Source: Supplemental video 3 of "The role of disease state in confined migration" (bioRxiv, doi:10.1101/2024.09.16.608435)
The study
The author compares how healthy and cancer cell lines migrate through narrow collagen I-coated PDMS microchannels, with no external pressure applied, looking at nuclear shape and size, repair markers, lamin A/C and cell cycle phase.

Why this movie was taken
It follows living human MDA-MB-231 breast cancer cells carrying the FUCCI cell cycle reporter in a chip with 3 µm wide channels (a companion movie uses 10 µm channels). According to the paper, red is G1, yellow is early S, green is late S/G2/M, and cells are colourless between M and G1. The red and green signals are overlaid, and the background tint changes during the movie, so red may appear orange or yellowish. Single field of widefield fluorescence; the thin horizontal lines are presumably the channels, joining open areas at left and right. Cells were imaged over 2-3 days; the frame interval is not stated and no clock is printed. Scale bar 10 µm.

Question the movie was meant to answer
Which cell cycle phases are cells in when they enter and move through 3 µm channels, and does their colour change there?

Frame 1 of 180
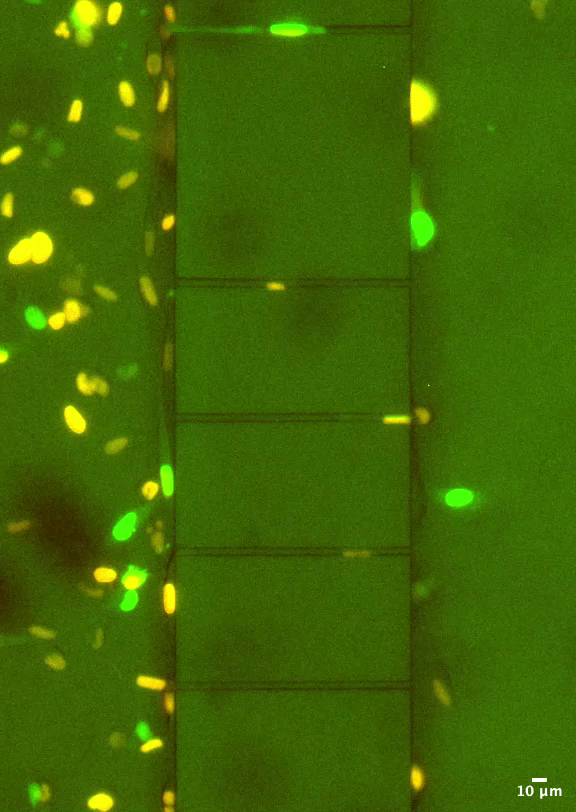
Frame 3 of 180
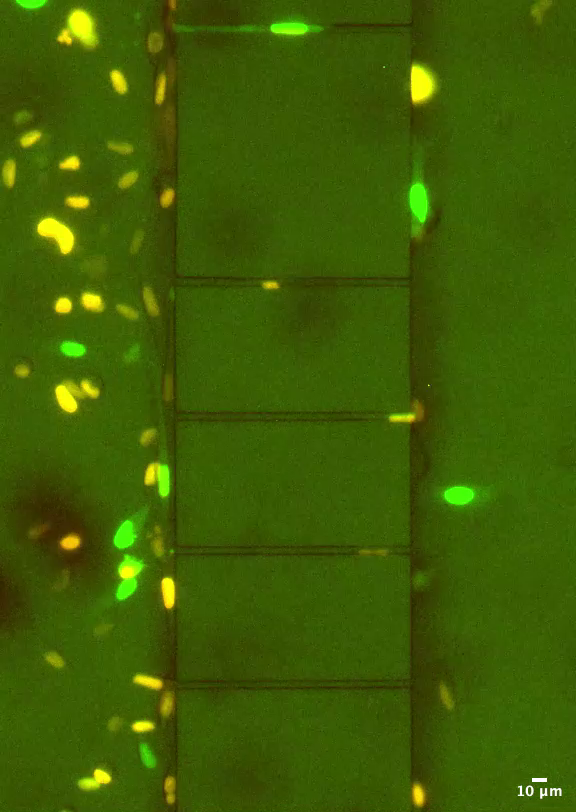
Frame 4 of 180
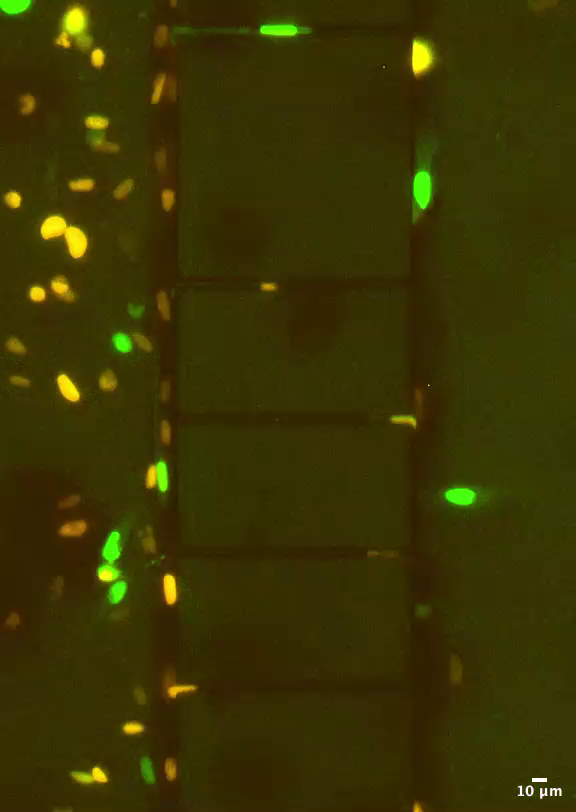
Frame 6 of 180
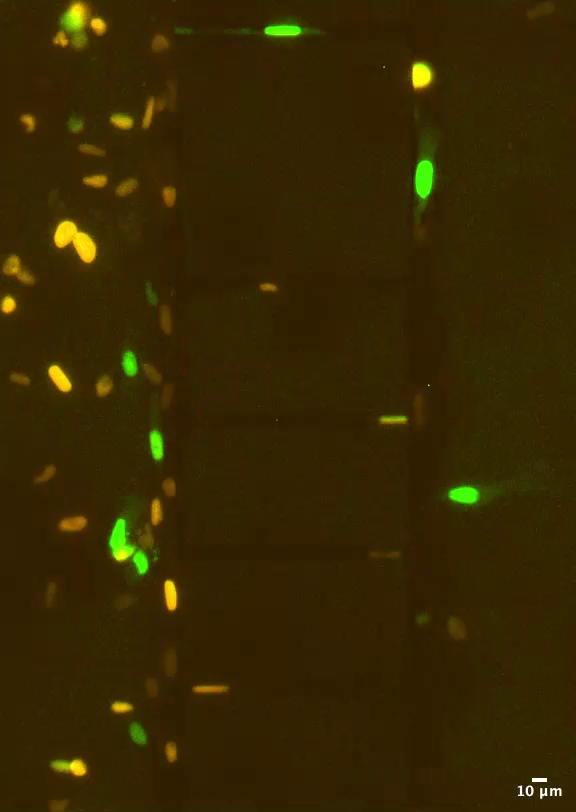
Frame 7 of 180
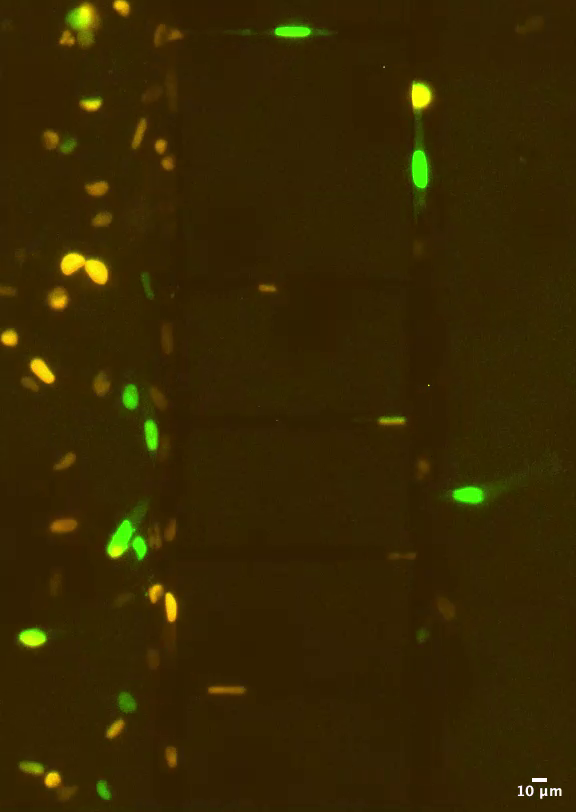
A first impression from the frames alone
One cell may cross the third channel, re-enter it from the far side, back out, probe the fourth exit, and stay late S/G2/M to the end without dividing. The notes treat these as separate cells, but the sheets allow one track. The third-channel nucleus with both reporters leaves around frames 21-26. A compact late S/G2/M nucleus then moves from the third exit to near the fourth (31-47), returns (52-67), re-enters the third channel (72-103), backs out (108-113), bends at the fourth exit (133-136) and stays nearby to frame 180. If this is one cell, its geminin-type reporter stays on for about the whole movie. If 180 frames cover the stated 2-3 days, that is longer than a normal S/G2/M phase. Possible causes are confinement damage, G2 arrest, polyploidy or light stress. The repeated re-entry would also show that leaving confinement does not end a cell's use of channels. The track is weakest near frame 62, where two late S/G2/M nuclei overlap at the third exit.

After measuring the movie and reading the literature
One cell reuses a channel without dividing
One breast cancer cell turned around inside a 3 µm channel, came out, later went back into the same channel and came out again without a visible division, but this is a single cell and nothing here shows that the channel delayed its cell cycle.

The tests that would show cause are missing. There is no damage or DNA stain, no low-light control, no stated frame interval and no fully tracked never-confined group. What follows concerns one cell.

The file holds 126 distinct images among 180. The nucleus is resolved in 123 of them and merged with a neighbour in three. At frame 1 it lies in the third channel near the right exit. It pokes out at frame 4, retreats about 62 µm inside by frame 16, turns and leaves at 21. No full crossing is seen. It starts positive for both reporters and is mostly green by about frame 20. A dual-positive nucleus in the fourth channel keeps its ratio over frames 11-19, but another on the exit wall also loses red, so display or bleaching may contribute. Figure 8B counts one yellow-to-green cell in 76 in 3 µm channels, perhaps this one.

The nucleus then travels to the fourth exit and back. Near frames 60-66 other green nuclei pass. The sharp bean-shaped nucleus stays outlined within the merged blob and emerges beside blurred neighbours, although its mean red drops from 24 to 16. It re-enters the third channel near frame 70, reaches about 34 µm, leaves at 103-107, bends at the fourth exit at 134-136 and is present at 180. Linking from 63 onward gives one track. I put a single identity at about 87%. Its green dims from frame 174, before the final image shift, so its fate is open.

Is the persistence abnormal? The part beyond overlaps is 81 distinct frames, about 31-46 h if the movie spans 2-3 days, against a mean green phase of about 27.5 h. That is a modest excess on an inferred clock.

Is it due to the channel? One nucleus in the 10 µm FUCCI movie is green in the open area in every sixth frame from 61 to 169, and a bilobed nucleus in the 3 µm movie stays green in the open area in sampled frames 74-177. Neither has a known earlier history, so they weaken a channel-specific cause without excluding it. Two left-side nuclei fragment, which fits general stress but does not prove it.

Reversal of this line in such channels is published (PMC11806051, PMC3112217). In what I read, the source paper does not report re-entry or follow-up after exit. What remains new is one FUCCI-followed cell returning to its channel. The return is shown for this cell at about 87% confidence; a cell cycle arrest caused by confinement is not shown.

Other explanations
Swap at overlap 60-66: about 8%. For: mean red falls 24 (59) to 16 (63), three green nuclei pass. Against: bean outline inside the blob, small moves, dim red neighbour at 57-59 explains some of the red.
Swap at exit 20-26: about 5%. For: merge at 20, 28 px jump and green 122 to 145 between 24 and 26. Against: the neighbour is redder and larger and moves steadily down.
Confinement-linked G2 arrest or damage: about 18%. No damage marker, DNA content or matched control. Green persistence outside channels speaks against need for confinement.
Normal long S/G2: about 28%. Fig 8A error bars are 95% confidence levels, not cell-to-cell spread; clock inferred.
Polyploidy: untestable. Area rises to about 470 px at 121 and falls to about 280 at 160, so shape or focus also changes.
Bleaching or display explains the red loss in part: possible, since one of two dual-positive comparators falls too.

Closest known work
Nearest: PMC11806051 (opened, passages). MDA-MB-231 in 3-11 µm PDMS channels; defines cells that enter fully, then stop or reverse and leave by the entrance. Same: line, width, reversal. Left as new: return of one followed cell to the same channel after leaving, with FUCCI.
PMC3112217 (opened, passages): turning back versus permeating at tapers, MDA-MB-231 permeate in 86-87%. No cell cycle in passages read.
PMC5997297 (opened, passages): FUCCI-MDA-MB-231 in guidance assays and microchannels, 30 h imaging; shorter than the persistence here.
PMC6627020 (abstract only): HT1080 Fucci cells in confining pores.
PMC4202296 (abstract only): longer Fucci green phase as readout of radiation-induced G2 arrest in HeLa.
PMC4977570 (abstract only): FUCCI isolation of doxorubicin-induced senescent cells.

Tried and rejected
Automatic green-duration survey: 82 tracks of at least 5 distinct frames, median 12.5, 95th percentile 44.65, target fragment 83. It appears to favour an unusual target but is not a control: linking breaks in the crowded left side (the target itself was split before 63) and cells leave view. Divisions could not be scored from sampled left-side sheets. Reporter level rejected because of saturation. The red loss as proof of S progression inside the channel was downgraded because one comparator also falls. Tests that could not be run: DNA content, gammaH2AX, p21, low-light control, known frame interval, full-rate never-confined controls.

